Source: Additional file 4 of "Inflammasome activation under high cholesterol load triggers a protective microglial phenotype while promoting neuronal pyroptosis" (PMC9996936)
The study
The authors raise the cholesterol content of cultured microglia and neuronal cells, expose them to bacterial products or amyloid-β (Aβ), and test how cholesterol affects the inflammasome pathway and cell survival.

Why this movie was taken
It is one of four live-imaging conditions (mock; Aβ; cholesterol plus Aβ; cholesterol plus glutathione ethyl ester plus Aβ). This one is Aβ (10 µM) without cholesterol enrichment. SH-SY5Y human neuroblastoma cells were transiently transfected with mNeonGreen-tagged gasdermin D (GSDMD; green), a protein that can form membrane pores in pyroptosis, a lytic form of cell death. Green shows where the tagged protein is; untransfected cells are not labelled. Single panel, spinning disk confocal, 60x objective, 37 °C. Images were taken every 20 min; the methods say imaging began at stimulation and lasted 8 h, but the caption says Aβ for 24 h and this file has 13 frames, so which period it covers is unclear. No clock or scale bar is visible in the frames supplied.

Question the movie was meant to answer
In cells given Aβ alone, how is GSDMD distributed over time, and do cell shape and integrity change?

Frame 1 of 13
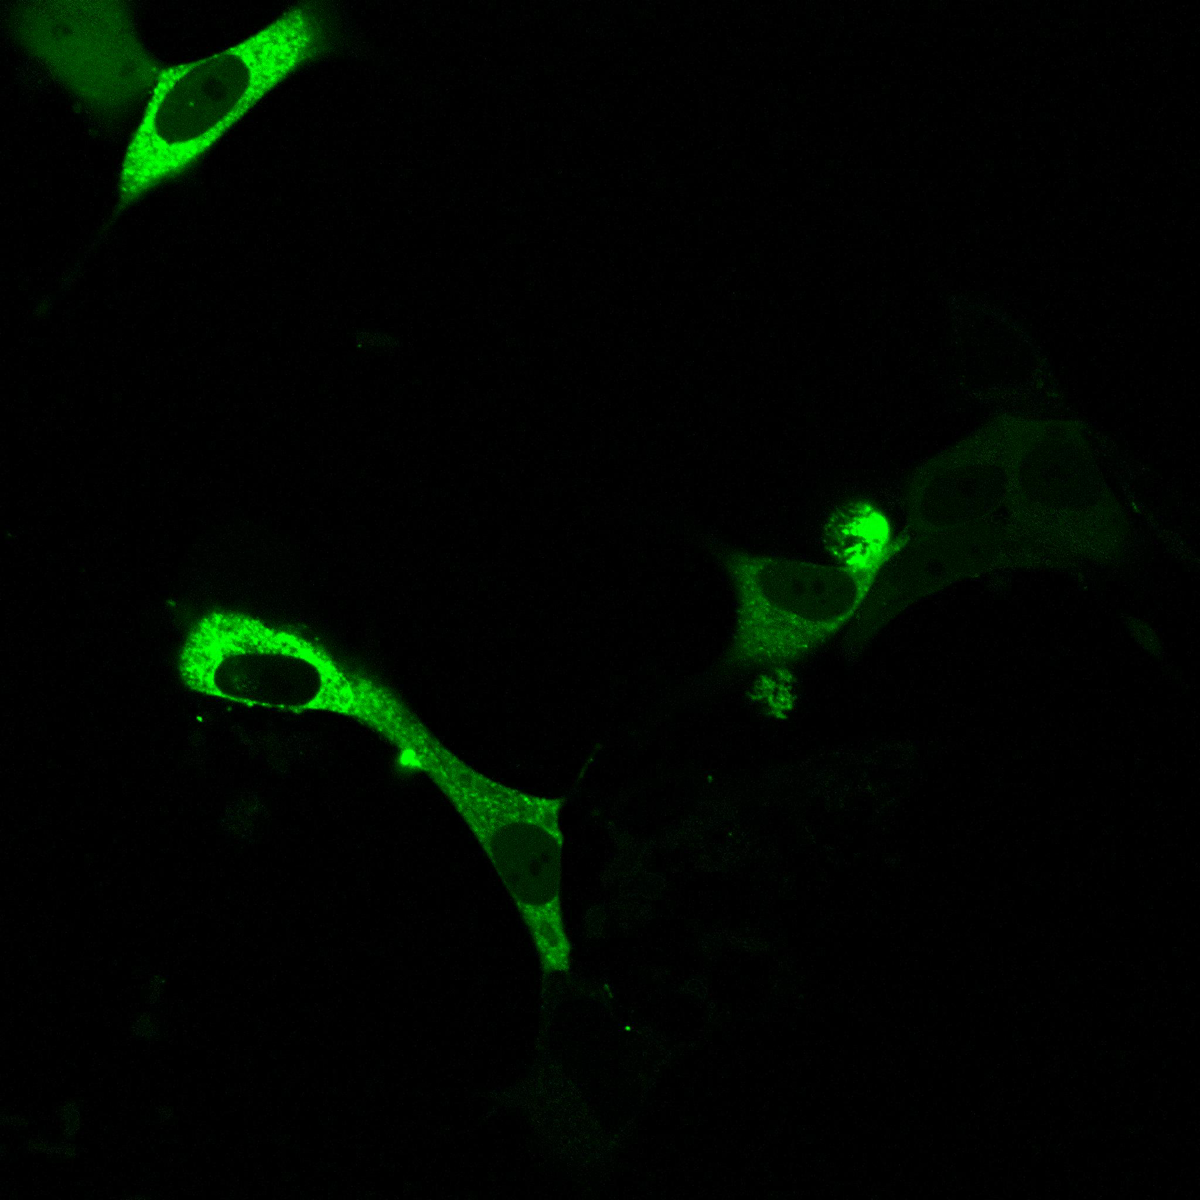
These SH-SY5Y neuroblastoma cells carry tagged GSDMD, which is normally held inactive in the cytosol because its C-terminal domain restrains its pore-forming N-terminal domain. In other work, inflammasome-activated caspase-1 cuts the linker between them, and the freed N-terminal fragments assemble into plasma-membrane pores that let ions and water through, so the cell can swell and lyse. Aβ can trigger this pathway in some cells. The test here is whether Aβ does so without extra cholesterol. The tag shows location, not cleavage.

At this point most labelled cells look intact and GSDMD looks largely unactivated. It fills the cytoplasm with a finely granular signal and is much weaker in the smooth, oval nuclei, with no continuous enrichment along the plasma membrane. The cells remain spread, spindle-shaped or polygonal, with thin processes, and none of these is ballooning. Their differing brightness probably reflects uneven uptake of the plasmid.

There are exceptions: a rounded body packed with clumped GSDMD abuts one polygonal cell, a smaller clump lies on its other side, and a bright knob sits on the elongated pair. These are probably remnants of dying cells or shed fragments. Since they are present from the first frame, they cannot be attributed to Aβ from this movie alone.

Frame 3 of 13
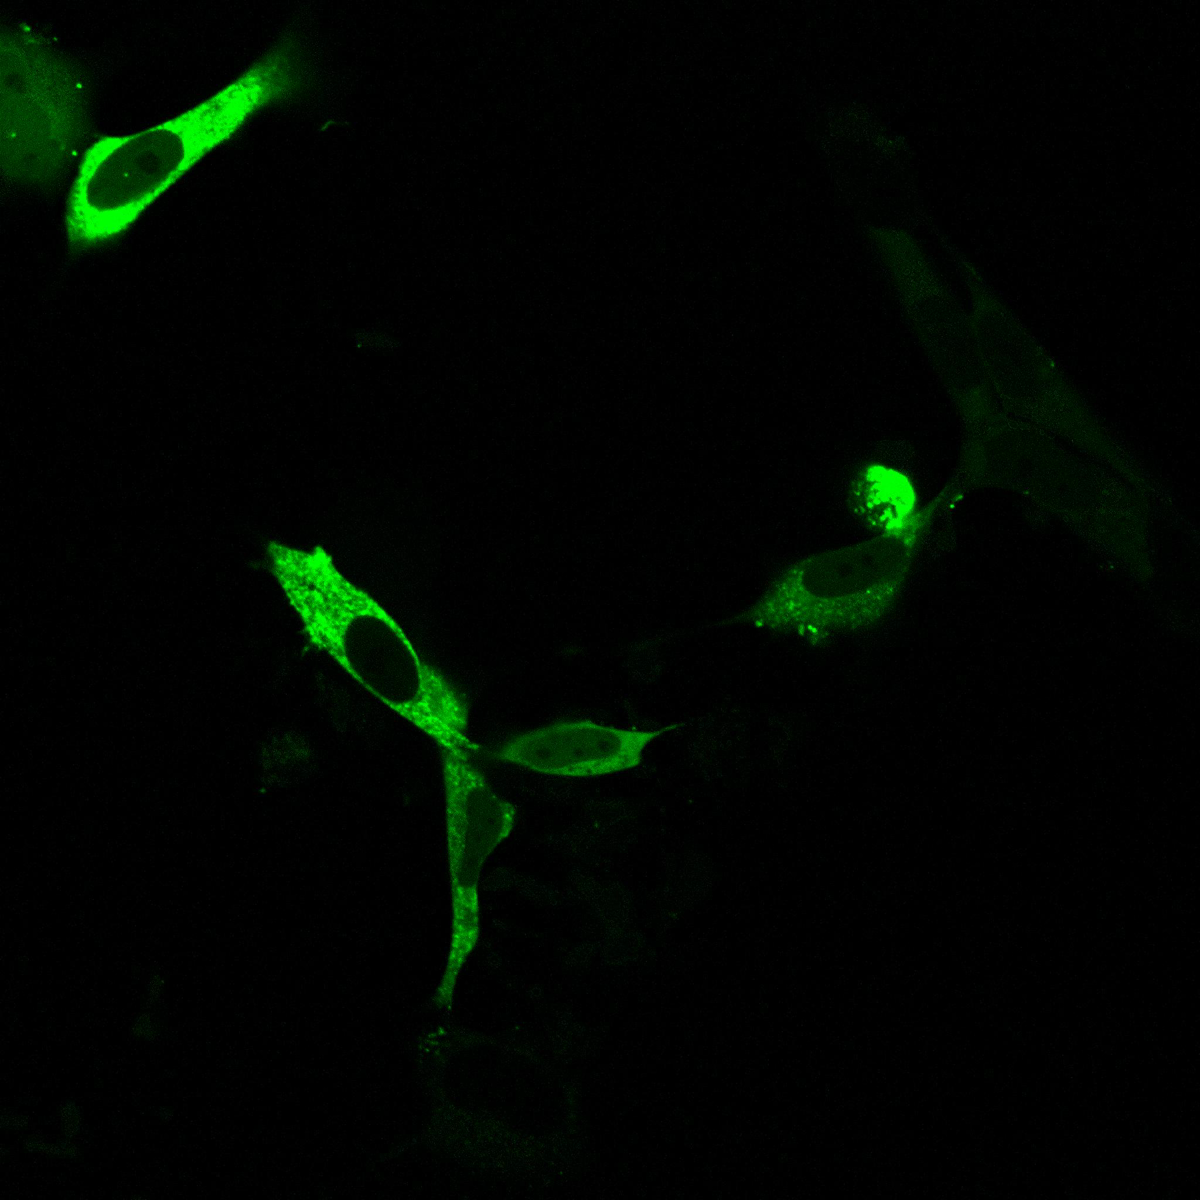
The labelled cells are crawling and reshaping, not lysing, so Aβ alone has not caused visible pyroptosis so far. Faint fixed debris stays put while the cells move, which means the motion is their own. The brighter member of the pair advances toward its partner and narrows, the partner slims into a spindle, and the dim group stretches out. A small labelled cell appears between the pair and the polygonal cell, then elongates with thin processes, probably having moved or settled into the focal plane.

GSDMD stays granular in the cytoplasm and low in nuclei, with no continuous membrane rim. The brighter cell briefly carried beaded, GSDMD-rich blebs at its rear and a vacuole beside its nucleus; both are largely gone now, more like retraction or local shedding than progressive ballooning. Its retained signal argues against rupture, though not against a few small pores. The clump-filled body travels with the polygonal cell, so it is probably attached to it.

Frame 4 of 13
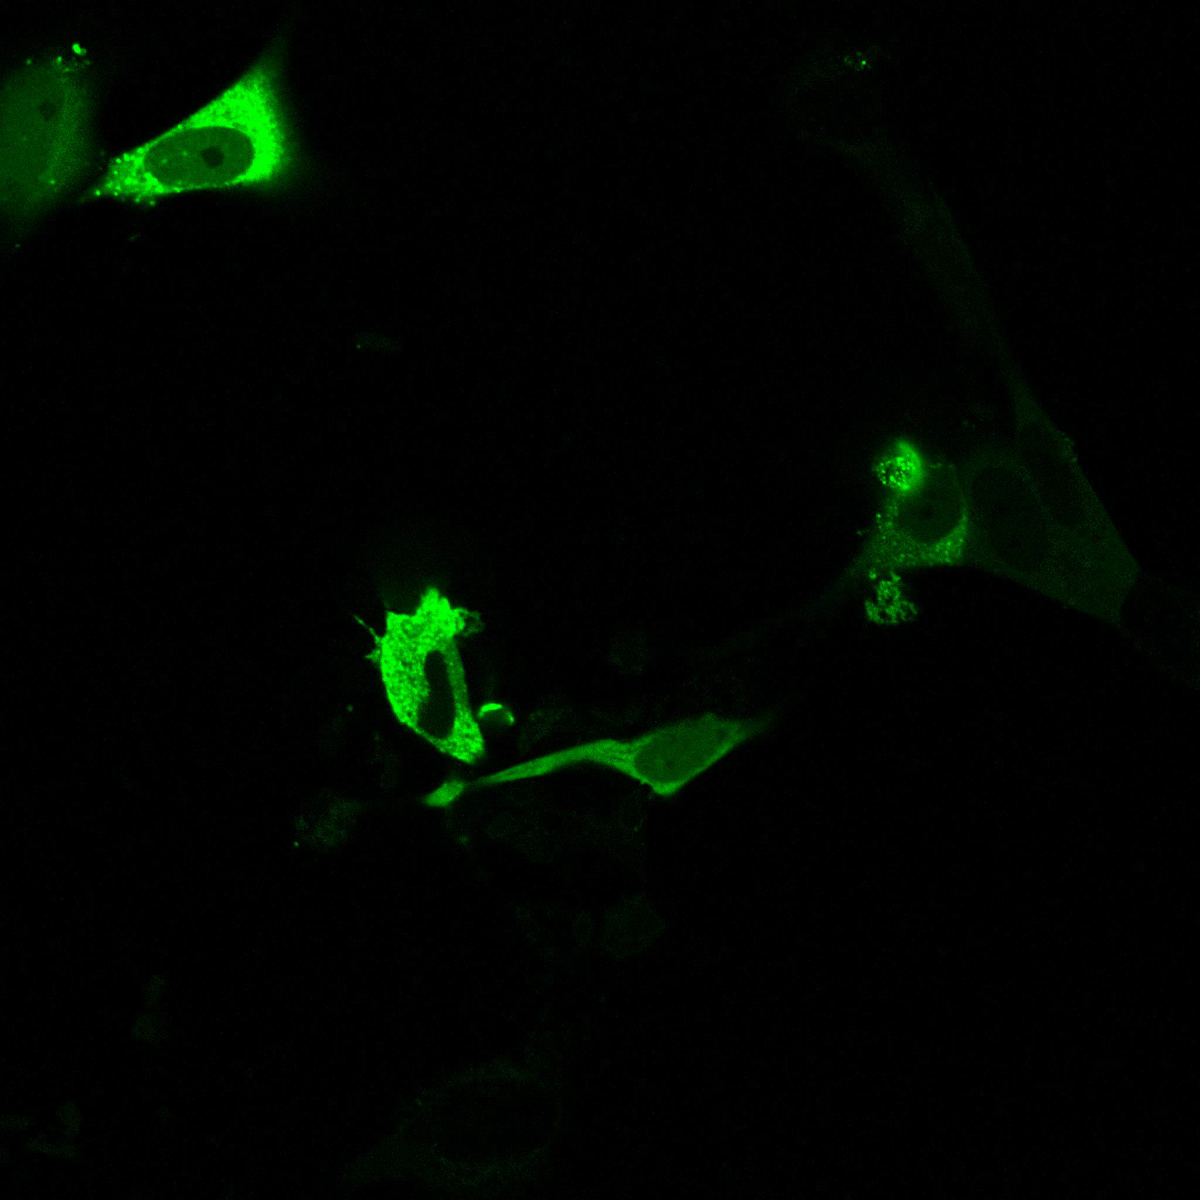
The cells keep remodelling quickly, but one labelled cell has dropped out of view, so survival is now less certain. The slender partner of the brightest cell is no longer recognisable. It may have detached, left the focal plane or lysed; one 20-min step cannot separate these. The cell with the long trailing process is probably the small neighbour, now stretched out, since its nucleus keeps a similar relatively high signal, about half that of its cytoplasm.

The brightest cell has contracted from a spindle into a compact shape with a narrowed nucleus, a ruffled edge and thin spikes, probably retraction fibres. Beside it lies a hollow, crescent-rimmed vesicle, possibly a bleb from it or from the lost partner. Its cytoplasm stays full of GSDMD, so it has not ruptured, though it may be stressed.

The upper cell broadens at one end, while puncta gather at its tapered end. The polygonal cell, already touching the dim group, now packs more closely against it and trails a faint process. Its round clumped body stays beside it, supporting attachment, but looks smaller and more speckled, probably because the section now cuts it off-centre. The lacy second clump, reduced to a few puncta in the previous frame, is back in view on the cell's free side. No cell shows a continuous GSDMD membrane rim.

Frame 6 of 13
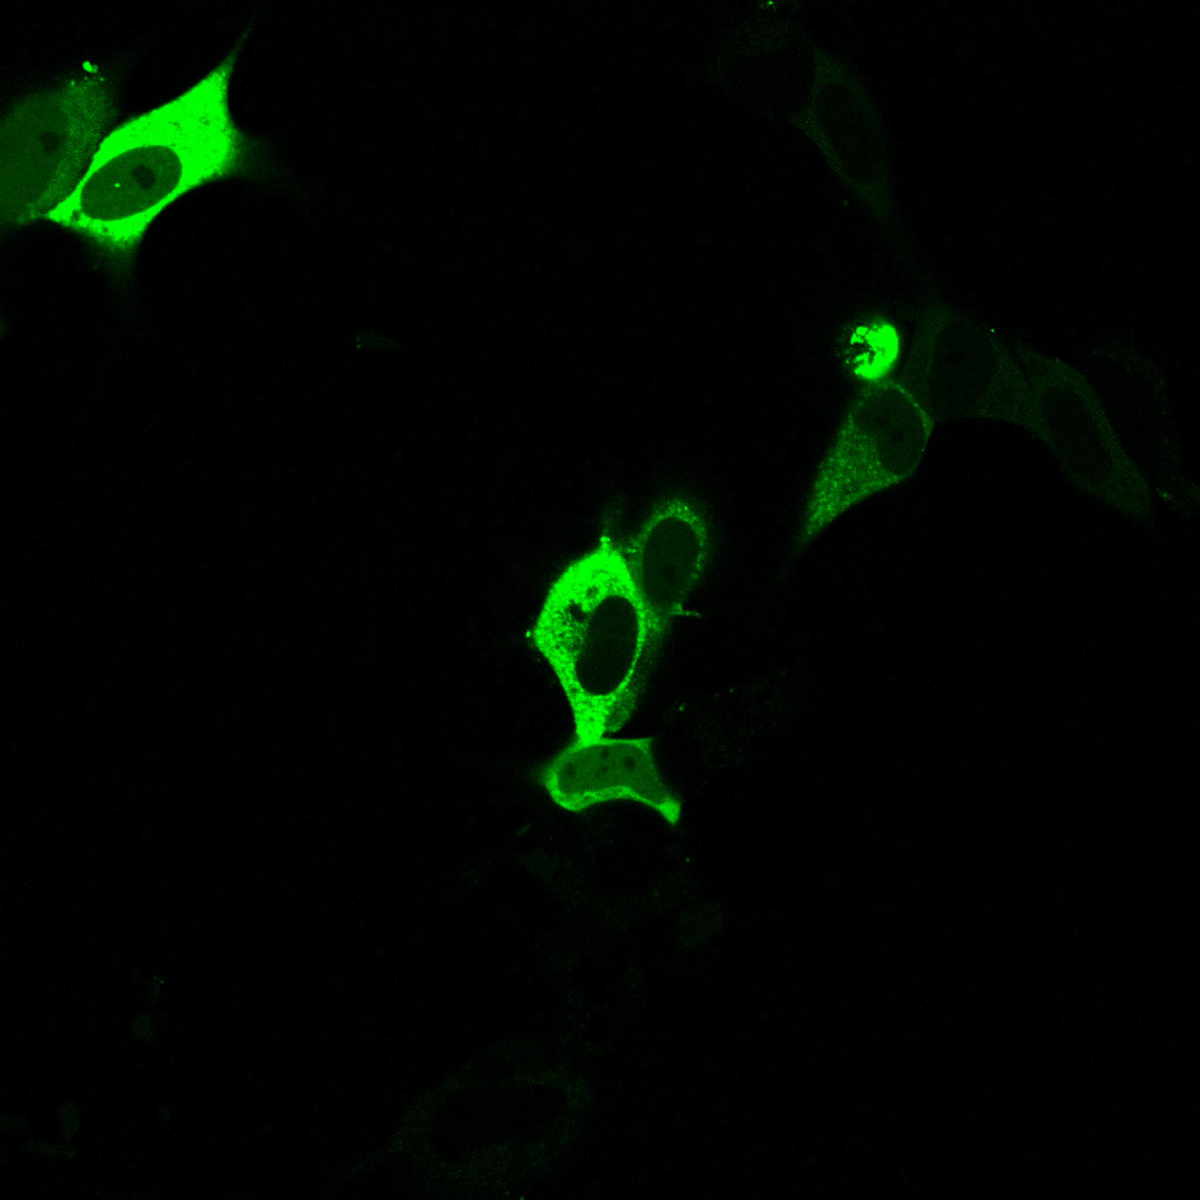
The cells go through cycles of contraction and respreading rather than progressing to lysis, so Aβ alone still produces no visible pyroptosis. The brightest cell has reversed its contraction: its ruffles are gone, its narrow nucleus is again a broad oval, and the hollow vesicle beside it has disappeared. Several vacuoles now lie near that nucleus, possibly enlarged endosomes, but its GSDMD-filled cytoplasm shows no ballooning. A dimmer cell with an intact nucleus now presses against it. This is probably the missing partner, so the earlier disappearance should not be counted as a death.

The small cell keeps its long process at first, then becomes compact as its body shifts toward where that process lay, consistent with active migration. The upper cell contracts briefly, then spreads again and loses its puncta, so those did not herald membrane pore formation. The polygonal cell becomes teardrop-shaped. Its neighbouring clumped body again looks as large, dense and round as at the start, so its looser look one frame earlier probably came from the optical level rather than from a change in the body. It still resembles a dying remnant. The second clump is no longer visible. GSDMD stays mostly cytoplasmic, without a continuous membrane rim.

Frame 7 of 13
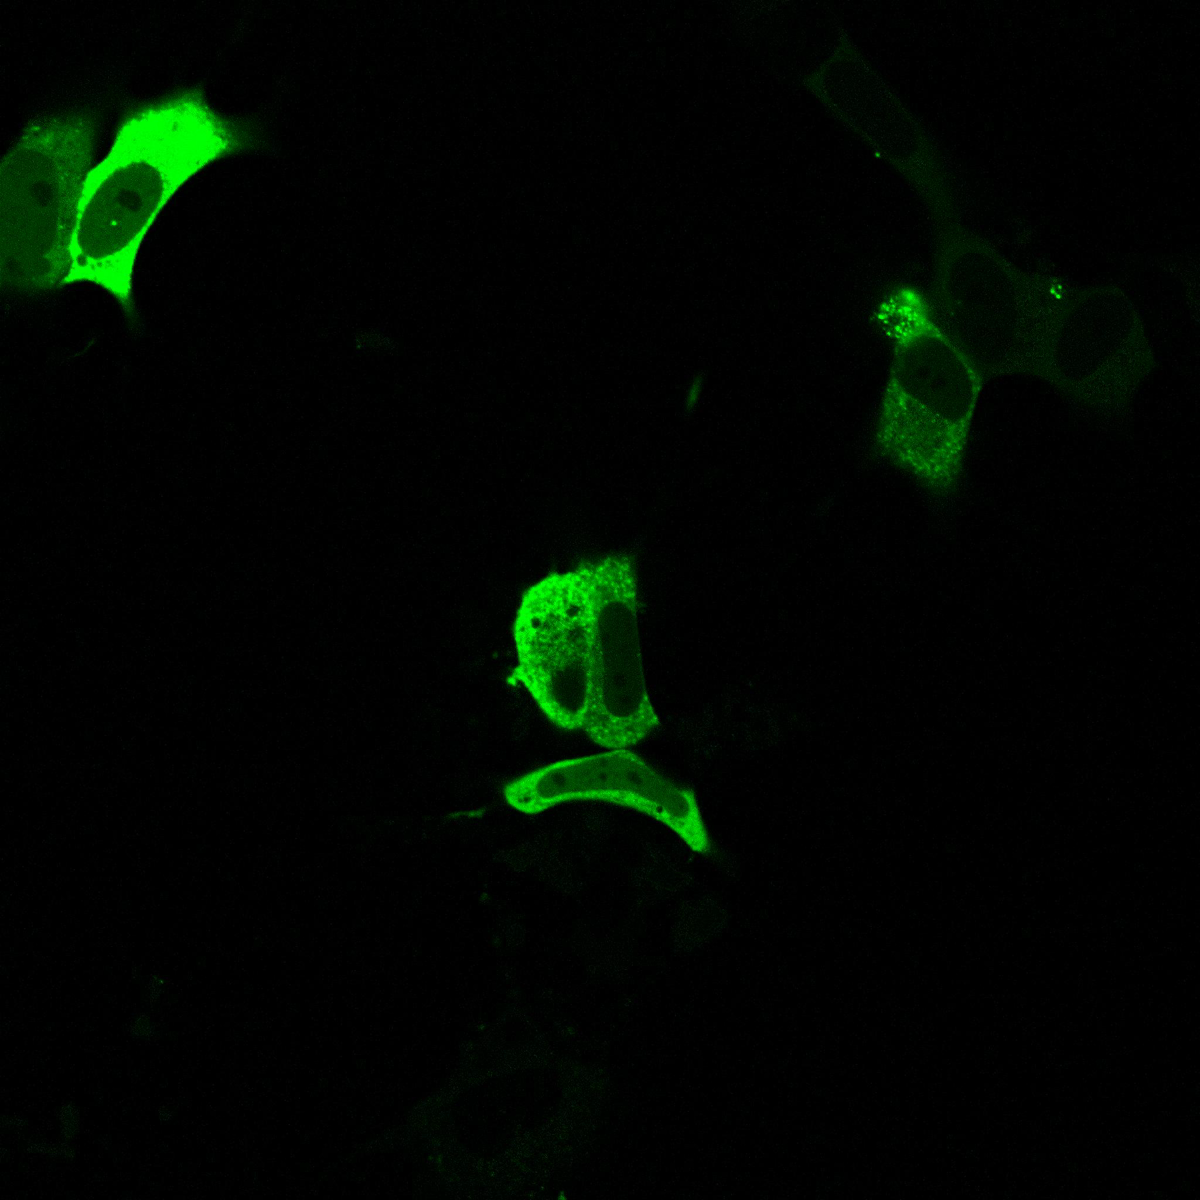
The cells are still intact and motile, and the central group has repacked: the partner, earlier feared lost, now lies flush along the vacuolated cell with a stretched, clearly bounded nucleus, further evidence that it survived. The small cell has elongated into a crescent beneath them, its nucleus bending with it, as expected when the cytoskeleton pulls on a deformable nucleus.

The vacuolated cell is the one to watch. It has lost its tapered foot and rounded up, with several small vacuoles, a knob at its edge and dimmer, more granular GSDMD. Its nuclear profile is less than a third of its previous area, from shrinkage or a different optical level. It could be stressed or contracting again, but it keeps most of its GSDMD and shows no continuous membrane rim.

The dense clumped body again appears as a smaller, speckled cluster, now with a blurred bright mass beside it. Because it looked like this once before and then became dense again, a shifted optical level explains it better than fragmentation or engulfment. The polygonal cell itself respreads.

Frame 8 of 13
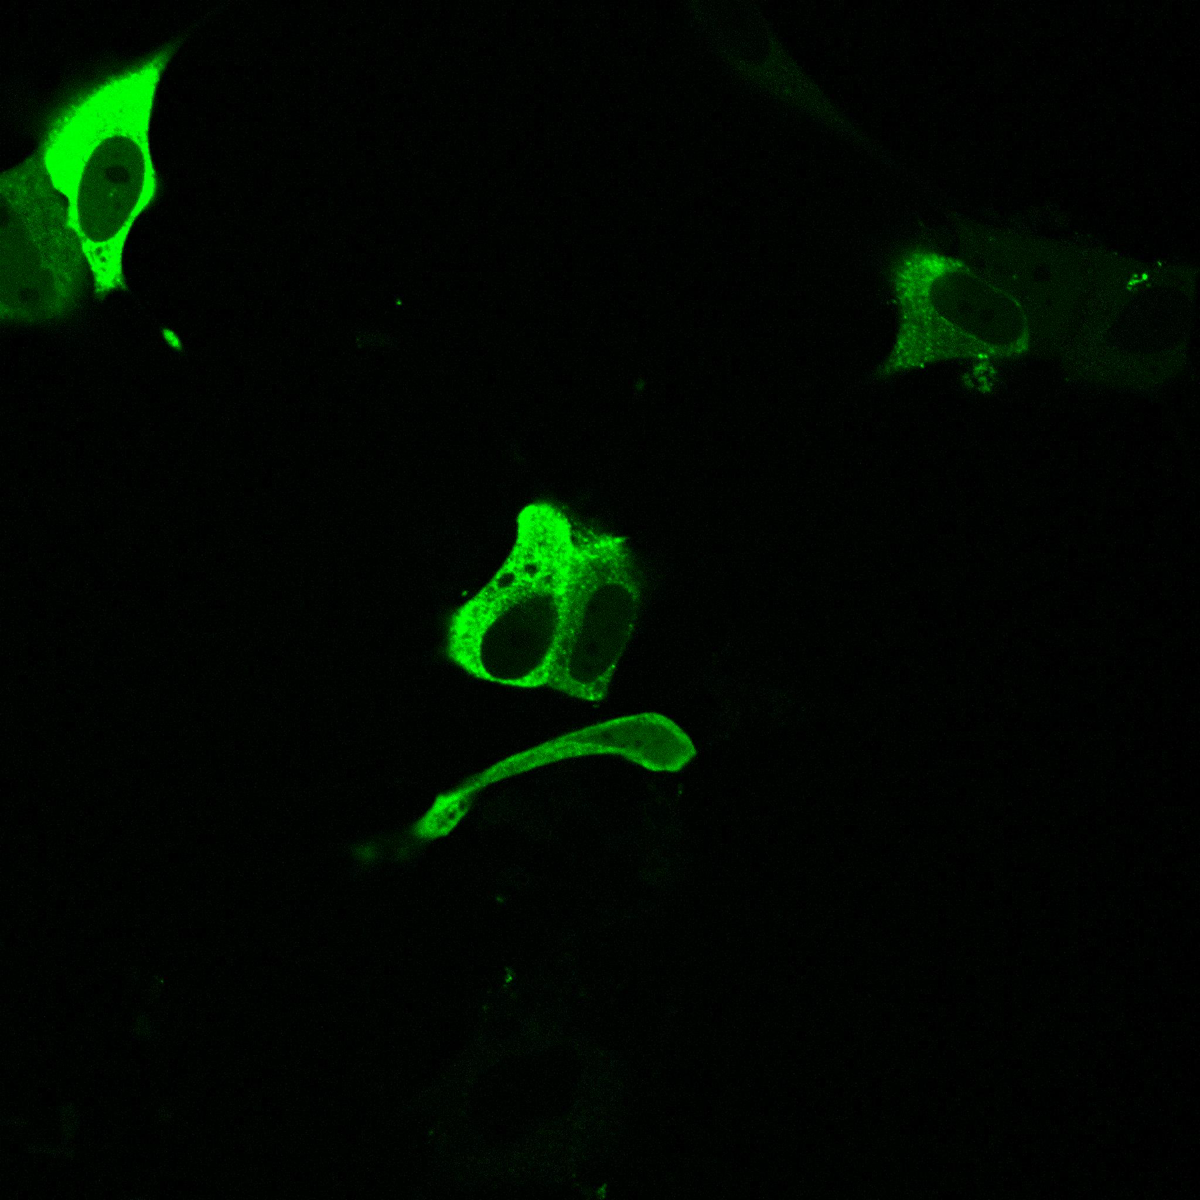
The vacuolated cell recovers over this interval, which makes its rounding another contraction rather than the start of lysis. It extends a blunt lobe, its nucleus is a broad oval again, its edge knob is gone, and GSDMD still fills its cytoplasm. The earlier small nuclear profile was therefore not lasting shrinkage. Its vacuoles persist without visibly swelling the cell. The partner's squeezed nucleus also widens as the pair reshapes.

The small cell stretches from a crescent into a long process with a vacuole-containing swelling, its nucleus apparently now in the bulbous end. The brighter edge there is probably thin cytoplasm around the nucleus, not GSDMD gathering at the membrane.

The brightest upper cell extends a pointed process; a labelled fragment beyond its opposite, narrow end could be left by retraction or drifting debris. The polygonal cell has reoriented, and the dense body at its junction with the dim group is no longer seen. A lacy, dimmer clump now lies on the cell's free side instead. Its place and texture resemble the second clump seen earlier, so it may be that one returning to view, not the dense body loosening. Whether the dense body detached, was taken up or left the optical section cannot be told. Aβ alone still produces no visible lysis.

